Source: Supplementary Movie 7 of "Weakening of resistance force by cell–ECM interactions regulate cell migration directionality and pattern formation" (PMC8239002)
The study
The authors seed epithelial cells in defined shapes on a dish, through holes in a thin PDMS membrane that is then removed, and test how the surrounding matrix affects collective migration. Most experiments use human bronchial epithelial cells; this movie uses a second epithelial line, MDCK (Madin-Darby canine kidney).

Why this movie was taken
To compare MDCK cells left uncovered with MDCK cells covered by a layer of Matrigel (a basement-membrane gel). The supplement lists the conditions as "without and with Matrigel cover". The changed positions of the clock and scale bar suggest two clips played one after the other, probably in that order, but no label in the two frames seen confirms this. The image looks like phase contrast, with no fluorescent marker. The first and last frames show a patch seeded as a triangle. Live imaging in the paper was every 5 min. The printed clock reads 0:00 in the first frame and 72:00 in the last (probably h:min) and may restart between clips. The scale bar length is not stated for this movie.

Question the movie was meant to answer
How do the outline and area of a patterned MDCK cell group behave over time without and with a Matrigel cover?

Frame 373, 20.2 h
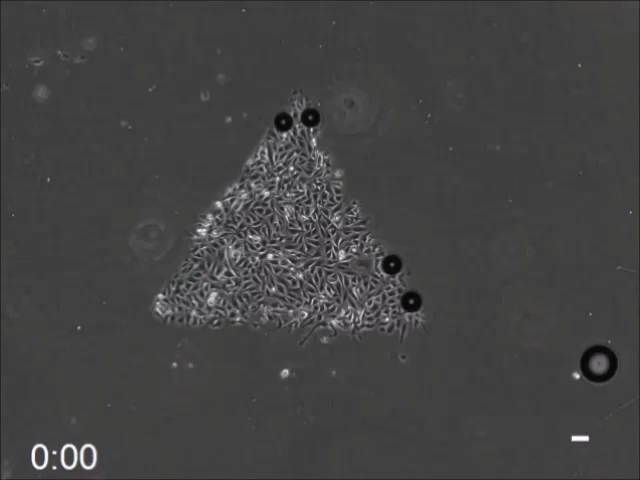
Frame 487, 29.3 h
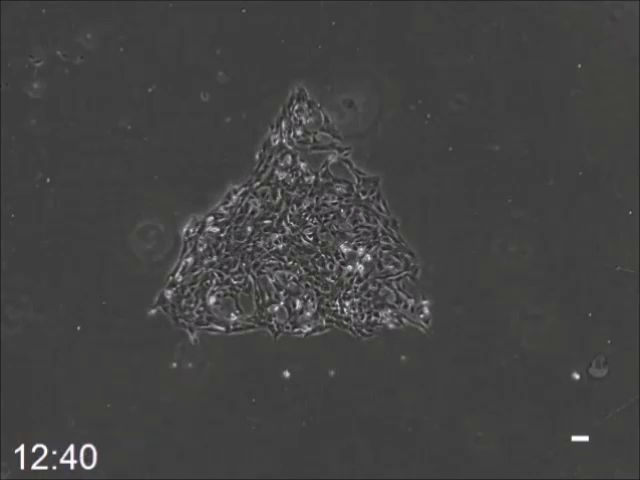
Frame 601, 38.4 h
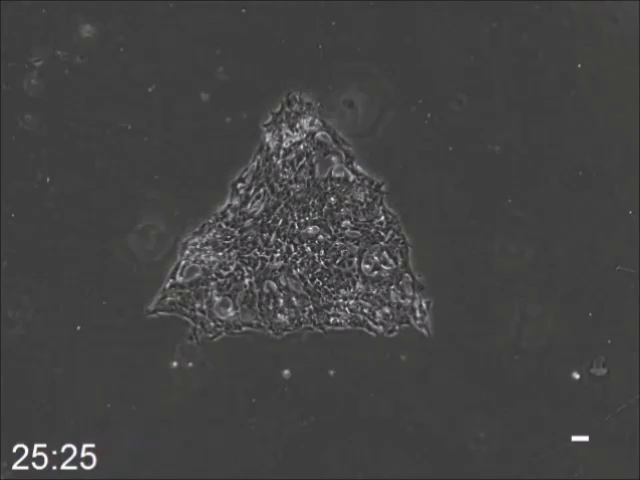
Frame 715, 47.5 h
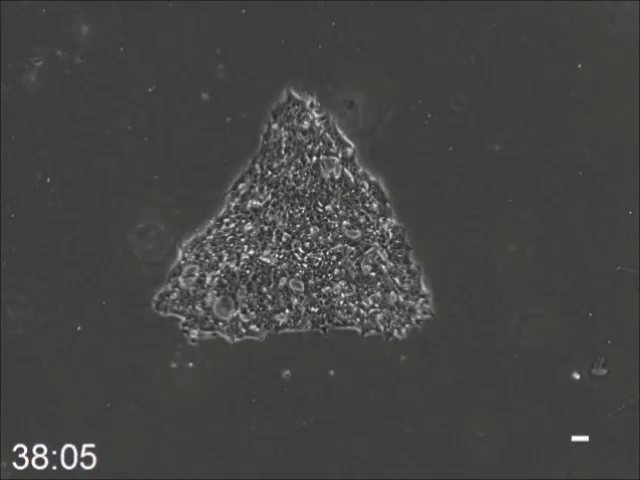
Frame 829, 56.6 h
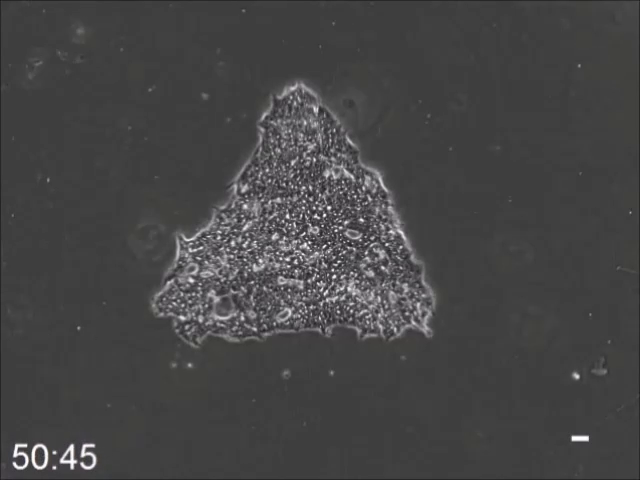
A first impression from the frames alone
The change from slender to rounded cells spreads from the lower centre outward. Frames: small rounded profiles appear first in the lower middle from about 14:40, occupy the centre by about 25 h, and reach the flanks and apex mainly between 31 and 37 h, while the outline changes little. Inference: this ordered spread, not explained in the notes, could reflect a jamming or columnar-maturation front starting where cells are most confined. It could equally follow an initial density gradient or local division, or thickness-dependent contrast. Matrigel contains growth factors, so an early scattered, slender state that later reverts is another possibility.

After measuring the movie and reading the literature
Gel-covered kidney cells round up over days
In the one Matrigel-covered patch of kidney epithelial cells filmed, slender cells gave way over about two days to small rounded shapes; the deep interior tended to change before the tip, but no ordered wave from the lower centre could be shown.

No replicate of covered MDCK exists in the supplied movies, nuclei are unlabelled, and the speed test did not reveal a front. Everything below concerns one patch.

MDCK cells seeded as a triangle and covered with Matrigel begin slender and end as small rounded profiles. Local elongation, measured as structure-tensor coherence, fell in 49 of 57 tiles. Bright-profile aspect ratio fell from about 2.2 to 1.65 in 8 of 8 overlapping regions. Uniform contrast, noise and blur do not create this, and debris stayed fixed. Three results disagree: left-flank coherence did not fall, the outermost rim became more aligned, probably through its bright border, and dark profiles showed no clear shape trend.

The first reader also saw the change spread from the lower middle. That order is not established. Half-times are 29, 34 and 29 h in the inner three zones and 41 h at the rim; lower and upper interior both cross at 32 h; the right flank (27 h) is no later than the lower middle (30 h). In 49 tiles, step time is unrelated to distance (rho 0.02) or height. Some evidence points the other way: integrated half-times put the deepest zone first (24 h) and the apex after the lower middle (43 vs 29 h), and the link between coherence and distance peaks at 40-50 h. A modest centre lead is therefore possible. Part of it is a standing edge effect, seen at the start, at the end and in uncovered MDCK.

The likeliest cause is crowding and maturation in a confined sheet, at about even odds. Bright-profile counts rise in 7 of 8 regions while the footprint is nearly flat to 31 h. But most of that rise follows the early rounding, left-flank counts fall, and dark-profile density falls. Layering is a serious rival: NHBE under gel go from two or three layers to a monolayer between 24 and 48 h. Starting texture is another: initial grain size correlates with timing, although the density proxy adds nothing once distance is allowed for.

The paper uses this clip for area only; Supplementary Fig. 1c prints three frames without comment on shape. Loss of aspect ratio and speed in maturing MDCK sheets is already published (PMC7404176), as is elongation of edge cells. What remains new is one gel-covered example with an uncertain apex lag. Nuclear labels, height stacks and replicate patches would decide it.

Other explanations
(a) Layering or thickness changing the phase image: mean and contrast rise from about 25 to 60 h, rings like lumens or domes appear, polarity of dark/bright profiles shifts, and NHBE under gel are in 2-3 layers at 24 h and a monolayer at 48 h. Against: linear contrast scaling does not lower coherence, but that does not test optical thickness. About 30%.
(b) Jamming front from the most confined place: integrated half-times and the transient rise in the distance correlation favour some centre lead; against are step times, non-monotonic half-times, no lag of the right flank, and simultaneous slowing. About 7%.
(c) Pattern already present at 0:00: initial dark-profile density rises with distance from edge (rho 0.42); initial grain size and initial coherence correlate with logistic midpoint (rho 0.33, p=0.02; rho -0.41, p=0.003), the second partly built in because starting level enters the fit. Against: with distance allowed for, the density proxy does not predict later coherence (partial -0.02 to 0.03). Open as the cause of the spatial pattern.
(d) Matrigel-driven scattered state that reverts: slender cells are already there at 0:00 and the gel is growth-factor-reduced. Weakly disfavoured, untested. About 8%.
(e) Standing edge effect of the measure: the uncovered MDCK rim is also more aligned than its core (0.36 vs 0.25). Contributory to the apparent order.

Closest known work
Nearest: PMC7404176 (opened): MDCK monolayers lose aspect ratio and speed over days as density rises. Same change. Left as new: only that it is seen in one gel-covered, triangular patch, with an uncertain apex/rim lag.
PMC7591531 (opened): MDCKII cells elongate at the free edge, with small aspect ratios far from it. Same edge-centre rule; the timing there is unjamming after release.
PMC4149355 (opened): collagen overlay makes MDCK sheets fold from the periphery, but not with a coverslip on one side. Different gel and outcome.
PMC4231087 (opened): MDCK spheroids with lumens in Matrigel; not patches.
PMC11137049 (opened): MDCK maturation at high, even density; different substrate.

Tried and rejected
Front from tile step times: no relation to distance or height. Dark-profile aspect ratio: no clear trend. Optical flow as a jamming readout: simultaneous in all zones and near background noise (0.002-0.38 px at sampled times after the first). Drift and repeated or spliced frames within the covered clip: excluded. Uniform contrast, noise or blur as the cause: excluded. Not run: nuclear count, manual cell outlines, spatially corrected null for tile correlations.

